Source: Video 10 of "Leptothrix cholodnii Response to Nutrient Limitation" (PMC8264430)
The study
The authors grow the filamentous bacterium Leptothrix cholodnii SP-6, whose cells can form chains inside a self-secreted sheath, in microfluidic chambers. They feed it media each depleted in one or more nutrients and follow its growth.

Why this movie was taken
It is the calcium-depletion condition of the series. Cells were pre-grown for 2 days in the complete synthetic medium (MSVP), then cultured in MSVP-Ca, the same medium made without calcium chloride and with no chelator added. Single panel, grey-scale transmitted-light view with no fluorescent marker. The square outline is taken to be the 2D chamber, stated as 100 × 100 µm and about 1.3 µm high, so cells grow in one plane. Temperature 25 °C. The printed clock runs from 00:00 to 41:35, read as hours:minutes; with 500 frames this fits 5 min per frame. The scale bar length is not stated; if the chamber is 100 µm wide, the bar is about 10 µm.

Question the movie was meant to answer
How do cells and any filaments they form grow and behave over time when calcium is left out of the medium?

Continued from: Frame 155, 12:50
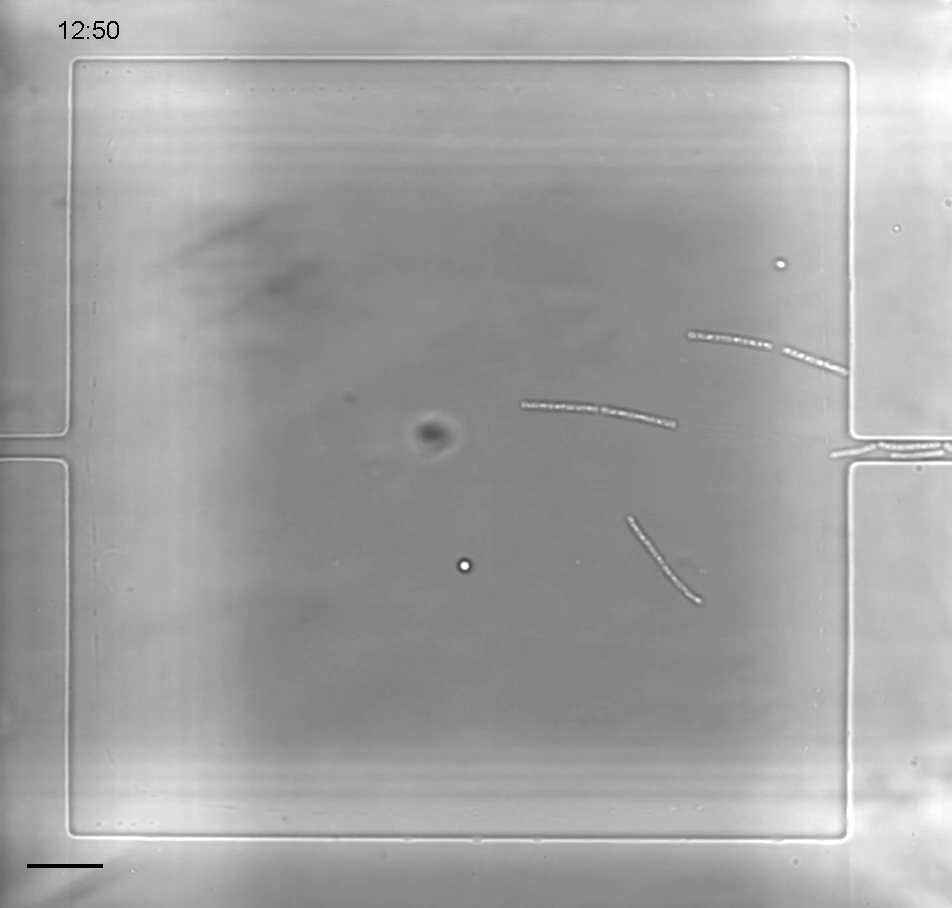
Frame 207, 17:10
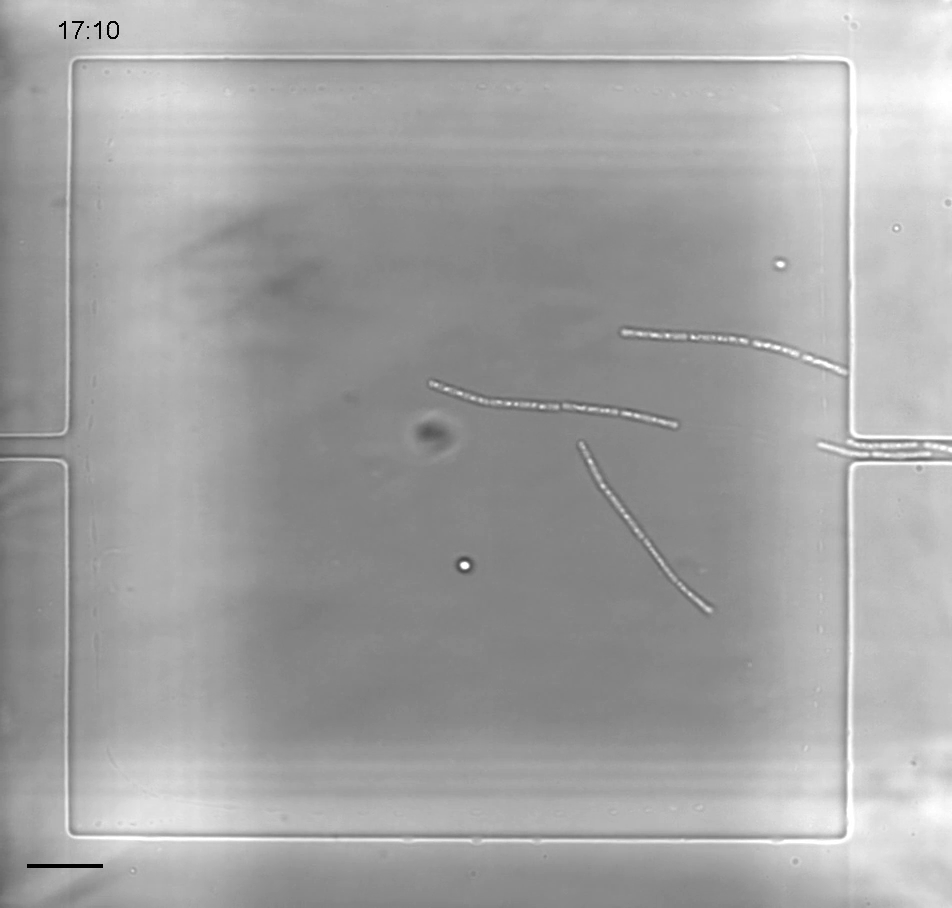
The separated wall-side fragments have come back into contact without added calcium, and growth explains this. The gap widens to about 2.5 µm by 13:35 as the inner fragment shifts slightly inward. That fragment's rear end then nearly stops, while the outer one, braced against the wall, extends until the two almost touch by 17:10. Contact does not prove re-adhesion, but the pieces stay in line throughout, as they would if unresolved sheath or polymer bridged the gap. A new narrow break within the outer fragment probably marks another division.

The other two lineages become long chains or filaments without parting. The middle one reaches about 33 µm, still continuous across its mid-length break, with its outer pole fixed and its free tip bending. The third lineage nearly doubles to 28 µm, mostly from its inner end, so its other end may now be held.

Doubling times are roughly 4.5 h for the third lineage, 6 h for the middle and 7 to 8 h at the wall. The middle lineage has slowed, perhaps from diluted calcium reserves, though drag or depletion of another nutrient could also slow it.

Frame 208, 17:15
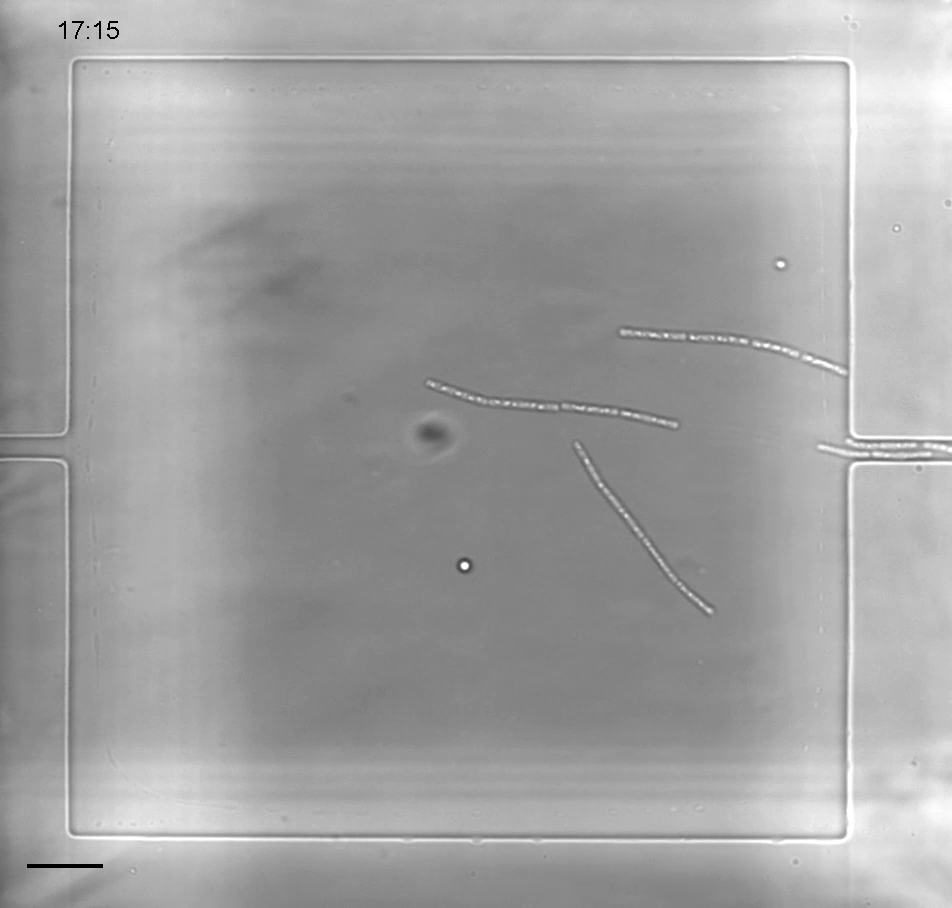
The filaments stay intact and keep their established holds, while the free end of the third founder's lineage flexes. Its inner tip swings sideways by roughly 0.6 µm, partly straightening the bend behind it, while the middle of the filament stays in place and the far end shifts little, if at all. The chain therefore bends without parting, so its cells are joined firmly enough to move as one despite the missing calcium, although its tip is only loosely held by the surface. Thermal bending or local flow could move it, or a small stick may have released elastic strain built up by growth.

The inner tips of the middle and wall-side filaments advance by perhaps 0.2 to 0.3 µm while their outer ends stay fixed. That is about what their recent growth rates predict, but is too close to measurement error to test for slowing. The two wall-side pieces remain nearly in contact, and no new break or separation appears.

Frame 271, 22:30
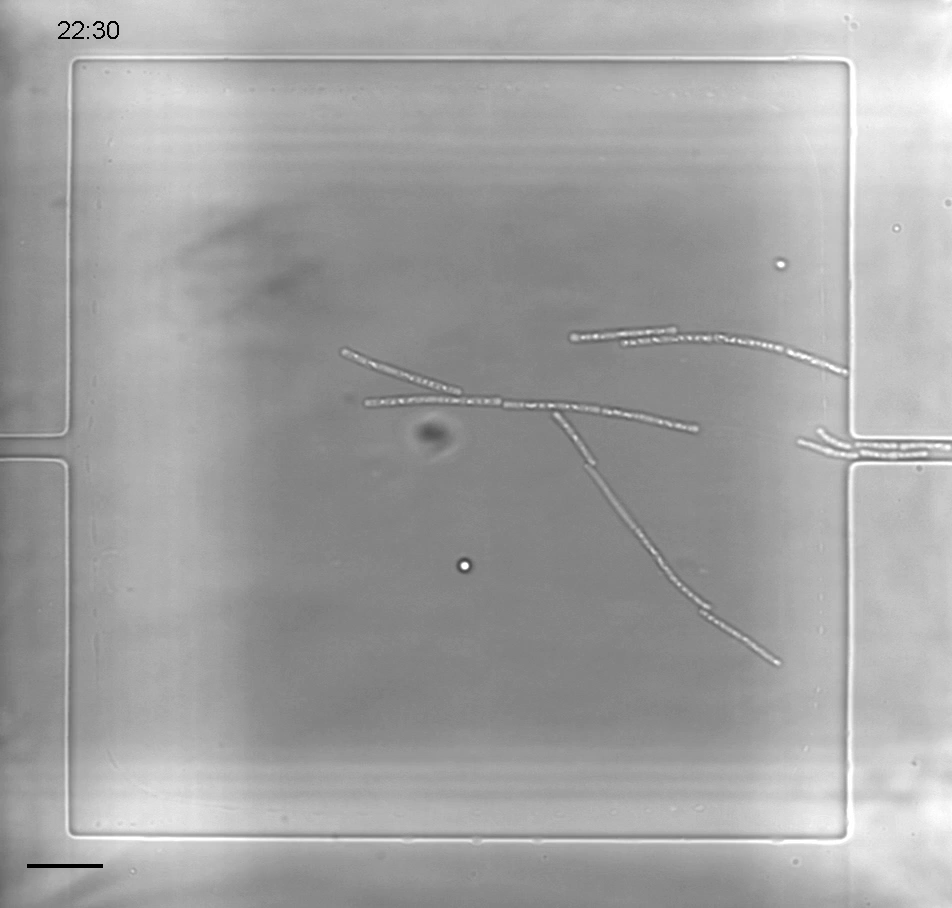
The chains now fail at their joints while still growing, and one stretch of cells dies or empties. The wall-side chain yields first, offset by 17:45 at a joint within its inner fragment, while the old gap stays closed and in line. The middle chain yields by 19:00 and the third founder's lineage at two sites by 21:20. The freed pieces slide past each other and lie overlapped, up to about 12 µm in the middle lineage. A tight sheath should resist this; growth against surface drag probably compresses each chain until a weak junction buckles. In the complete-medium movie of this study, filaments reach 70 to 75 µm without parting, so weak cohesion here probably reflects missing calcium.

In the third lineage, a segment about 12 µm long abruptly shortens by about 1 µm between 21:05 and 21:10, drawing away from both neighbours, and its contrast drops. By 22:30 its granules are no longer distinct, while the cells on either side look unchanged. Sudden loss of turgor followed by leakage, as in lysis, fits best. Other work found that calcium suppresses autolysis in Leptothrix (PMC4381217), so its absence could contribute.

The third lineage's inner tip reaches the middle chain around 19:00, and its outer end advances about 10 µm, so that end is not firmly held.

Summed lengths reach roughly 42, 58 and 44 µm for the wall-side, middle and third lineages, the last including the emptied stretch. Doubling takes about 10, 6 and 8 h; the first and last have slowed, perhaps from depleted calcium reserves. Chains from the channel also edge inward and splay apart.

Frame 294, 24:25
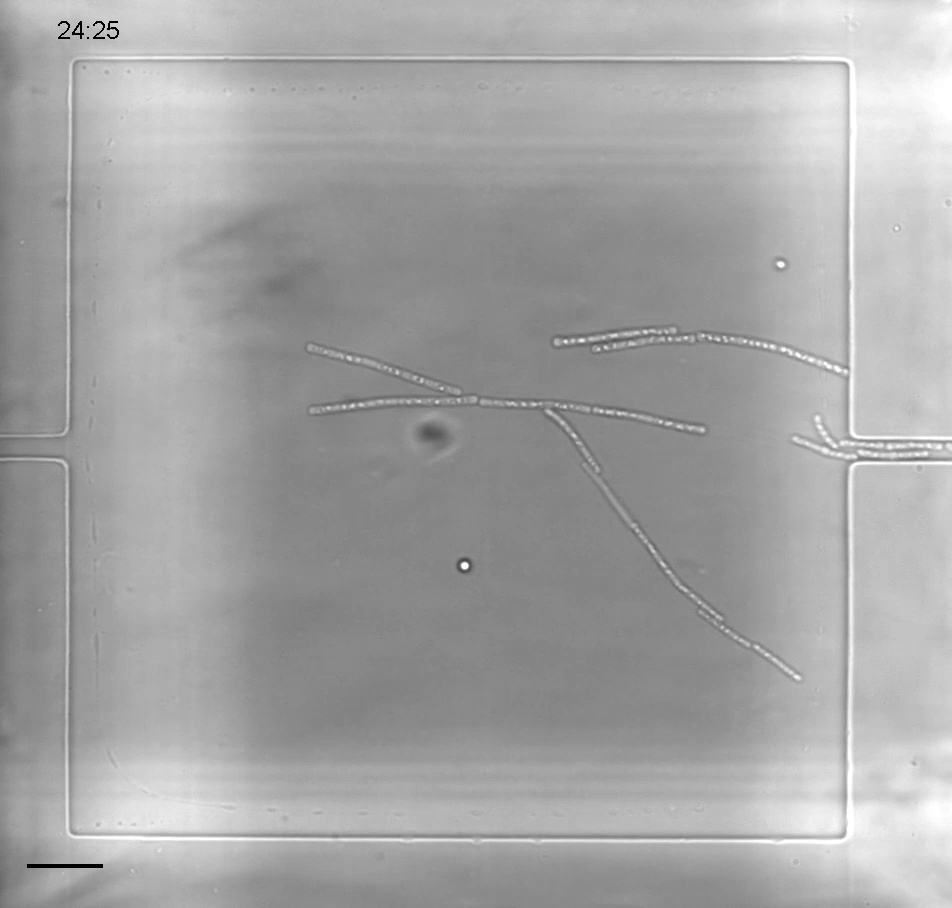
The living chains keep growing without added calcium, and that growth goes on buckling them at their division junctions. In the third founder's lineage, the junction at the outer end of the emptied segment kinks from about 23:10, and the outer piece, still straight at 24:05, is offset near mid-length by 24:25. Its innermost piece, pressed against the middle chain, now bows. A fresh joint also steps sideways in the wall-braced chain. Bending or sliding thus relieves compression, and sheath around these joints is probably absent or weak. The emptied segment keeps dimming and does not elongate, so its cells have not recovered.

The earlier breaks lengthen into overlaps of about 10 µm in the wall-side lineage and 19 µm in the middle one, whose two inner tips advance side by side. Pieces stay close rather than drift away, through residual polymer or simply drag in the shallow chamber.

Summed lengths reach about 48, 70 and 53 µm for the wall-side, middle and third lineages. The first two double in roughly 12 and 7 h, and the third in about 6 h if the emptied stretch is left out. That is not clearly slower than before, so any depletion is gradual. At the chamber mouth, one arriving rod swings away from the chain behind it.

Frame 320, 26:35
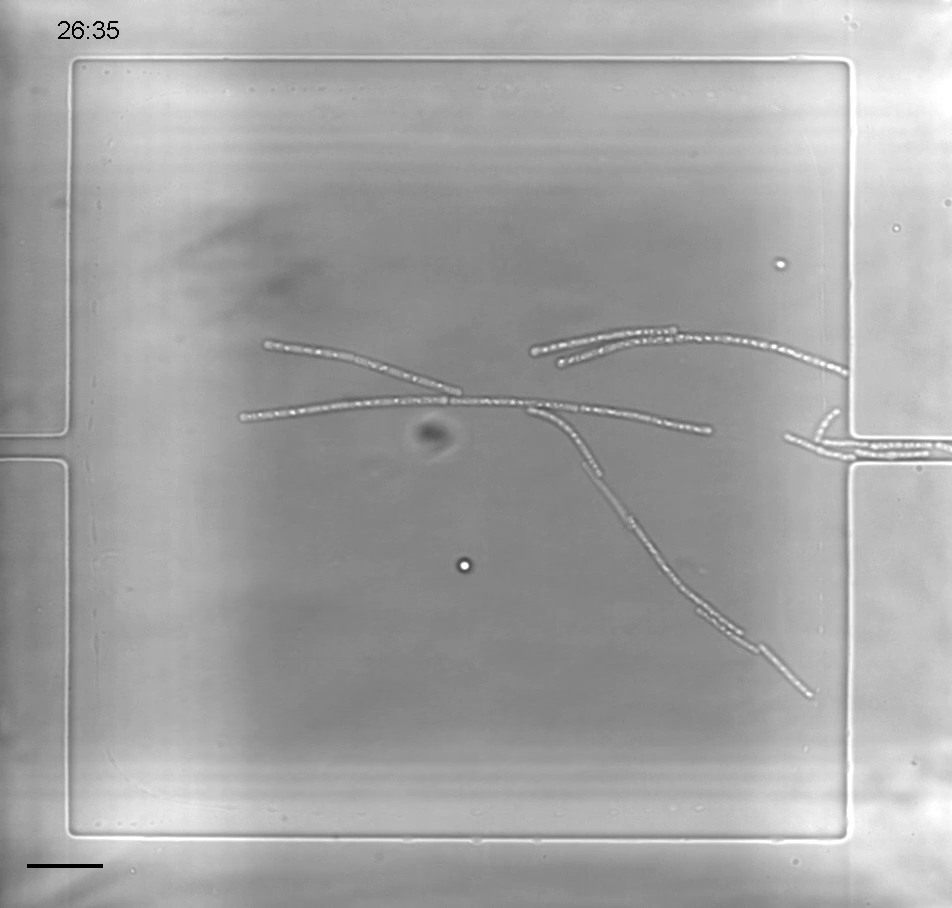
The chains are still growing without added calcium, but displacement of existing joints now does most of the work of relieving compression. The middle lineage's overlap lengthens from about 19 to 25 µm, and its lower inner tip advances about 9 µm while the opposite tip gains under 1 µm, so growth is being vented inward. In the third lineage the overlap roughly doubles to 6 to 7 µm and the outermost piece pivots at its offset joint. Its innermost piece bows more strongly as its tip bends and slides along the middle chain, yet does not break. The step in the wall-braced chain now looks nearly smooth, so a kinked joint need not part.

The emptied segment of the third lineage, about 10 µm long, neither elongates nor moves and has faded further, to about half its contrast at 22:30. The living chain behind it now starts to ride past its end. This supports dead cells slowly losing their contents.

Summed lengths reach about 56, 85 and 61 µm for the wall-side, middle and third lineages, doubling in roughly 8 to 9 h, with no clear further slowing. At the chamber mouth, the splayed rod's base is carried inward as its free end swings toward the wall.

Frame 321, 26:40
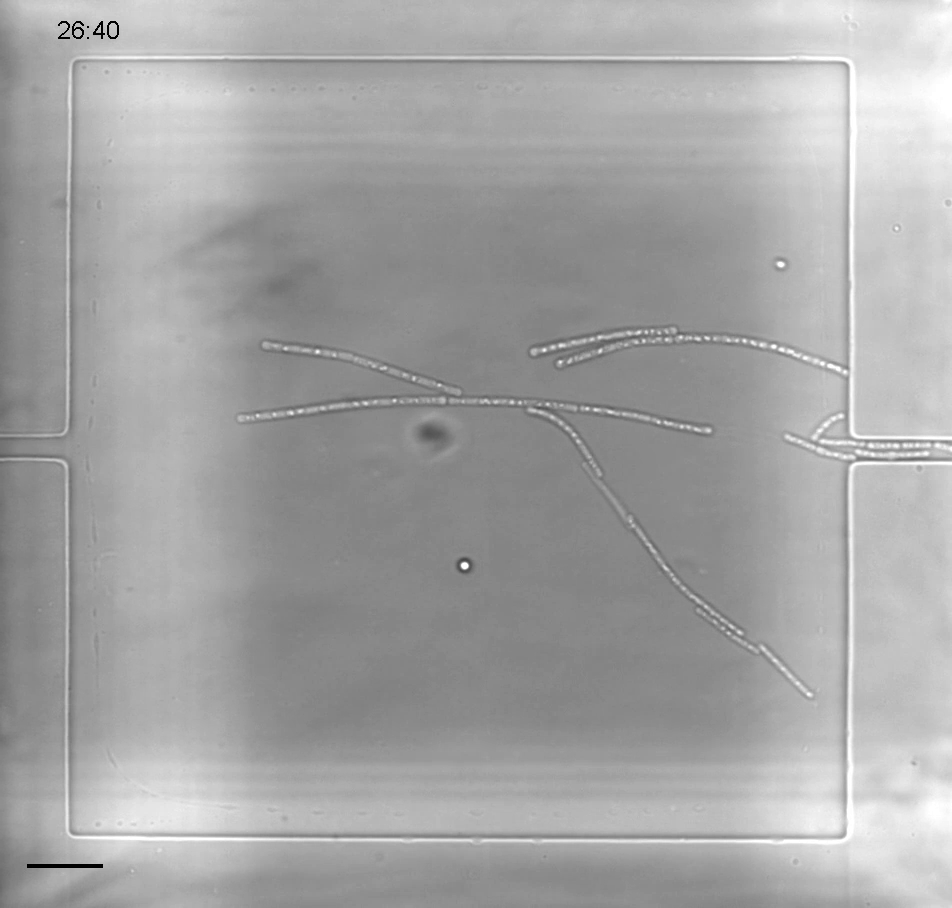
The most visible response is at the chamber mouth, where the splayed rod keeps folding back toward the side wall. Its free end swings roughly 15 to 20° and travels nearly 1 µm, while its base shifts only about 0.4 µm inward, continuing the earlier movement. The other arriving chain beside it barely moves, so general flow is a poor explanation. Growth of cells in the channel probably pushes the base forward while the rod pivots at a weak junction, although thermal swinging or a brief slip could add to one five-minute step.

The middle lineage's two inner tips each creep inward by about 0.3 to 0.4 µm while its outer end stays put. That is near the measurement limit but is about what its recent 8 to 9 h doubling predicts, so growth without added calcium has probably not stopped abruptly. The wall-side and third lineages hold their joints, bends and overlaps, with no new separation.

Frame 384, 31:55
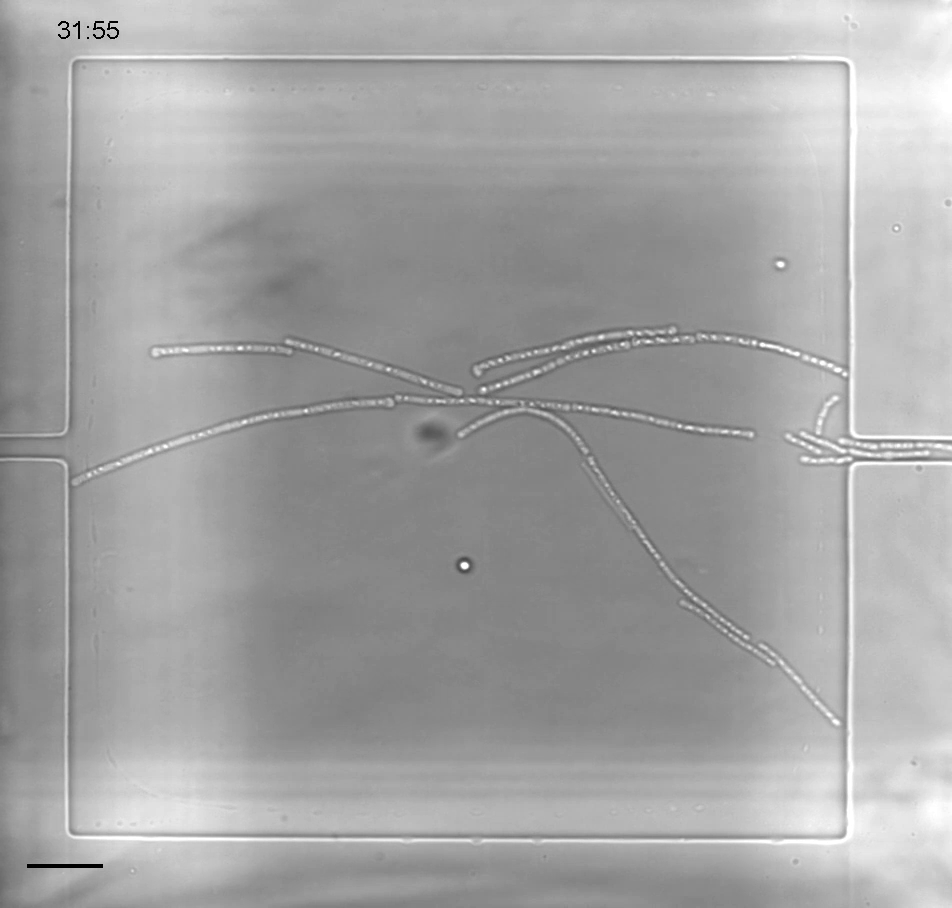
Growth without added calcium is now pushing separate pieces of chain into one another. In the third lineage, the long piece extends past the emptied segment and meets the rear of the innermost piece at about 30:10 to 31:00. The innermost piece then arches sharply around the middle chain, and its tip speeds up from about 1 to 2-3 µm per 50 min, so the growing neighbour is probably pushing it. The emptied segment stays near 10 µm and in place and fades to a faint outline, which fits dead cells reduced to an envelope.

Joints keep yielding. The upper middle-lineage piece kinks by 31:00 and is offset by 31:55, while steps appear in the lower middle chain and, again, in the wall-braced one. The middle chain also pushes outward: its outer end advances about 5 µm toward the chamber mouth, so it is no longer held. Its inner tip has just reached the opposite wall, which should add compression.

Summed lengths are about 75, 128 and 89 µm for the wall-side, middle and third lineages, doubling in roughly 13, 9 and 10 h, or about 8 h for the third without its emptied stretch. That suggests gradual slowing at the wall, from calcium depletion or growing drag. Another chain enters from the channel by 28:25.

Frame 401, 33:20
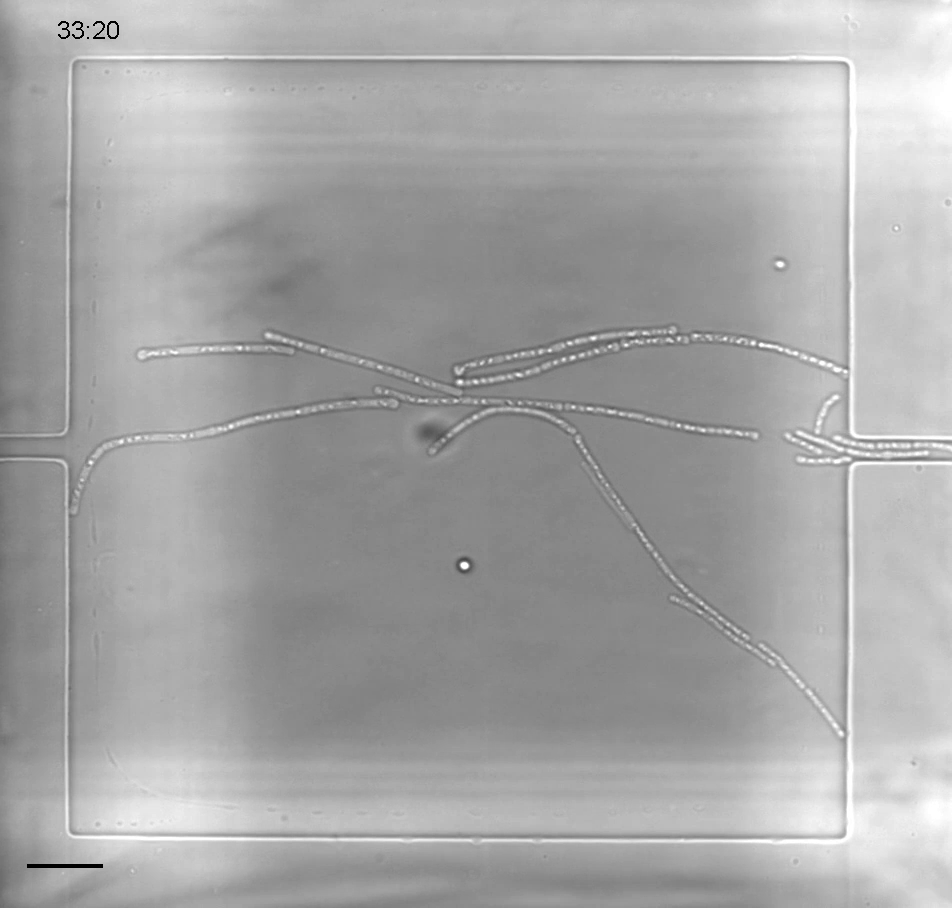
The opposite wall now blocks the lower middle chain, and the chain relieves its own growth by slipping, bending and parting at a joint. Its tip slides about 3.5 µm along the wall by about 32:25, then nearly stops. The still-growing cells behind it buckle into a hook that tightens until 33:20 without a visible break. Friction or polymer probably caught the tip, leaving growth no straight path. Farther back, the stepped joint opens into an overlap of about 2.5 µm, so daughter junctions can tolerate sharp bending yet yield to sideways offset under compression. The upper piece's offset joint also overlaps, by about 3 µm.

In the third lineage, the arched innermost piece advances about 4 µm with the long piece pressed behind it, while the emptied segment remains static. Its outermost end reaches the side wall by about 33:00, so this lineage too is now confined at one end.

Summed lengths are about 79, 142 and 96 µm for the wall-side, middle and third lineages, doubling in roughly 14, 10 and 11 h. Growth continues without added calcium, with no clear further slowing beyond measurement error.

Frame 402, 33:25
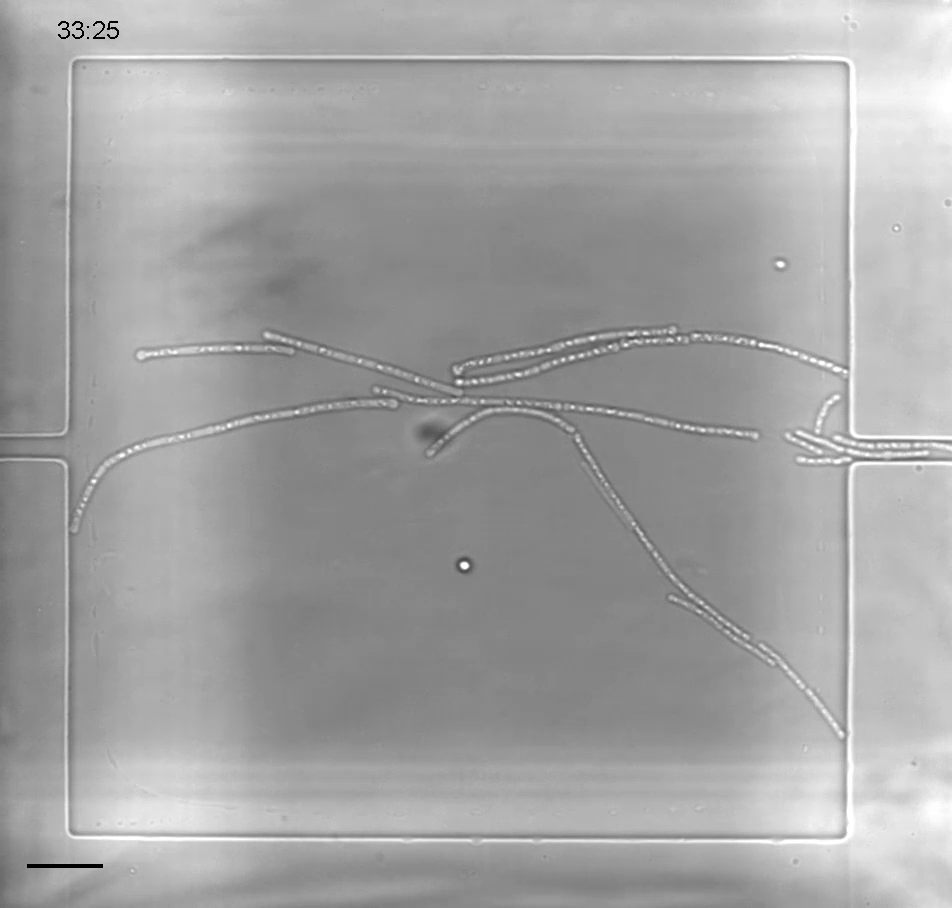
The middle lineage's lower inner chain slips along the opposite wall and springs partly straight, so its earlier catch there was temporary. The tip moves about 2 µm along the wall in five minutes, while the tight hook opens into a smoother arc and the chain's rear end stays almost fixed. At a doubling time near 10 h, this piece would add only about 0.3 µm in that time. Most of the movement must therefore be stored bending released when friction or polymer gave way, probably a stick-slip cycle loaded by growth; a flow pulse is less likely because the neighbouring chains hold still. The hook was thus at least partly elastic, and its cells remain joined through the release despite the missing calcium.

The arched innermost piece of the third lineage advances by perhaps 0.3 µm, near the measurement limit. The other joints, overlaps and channel chains hold, and the interval is too short to test for slowing.

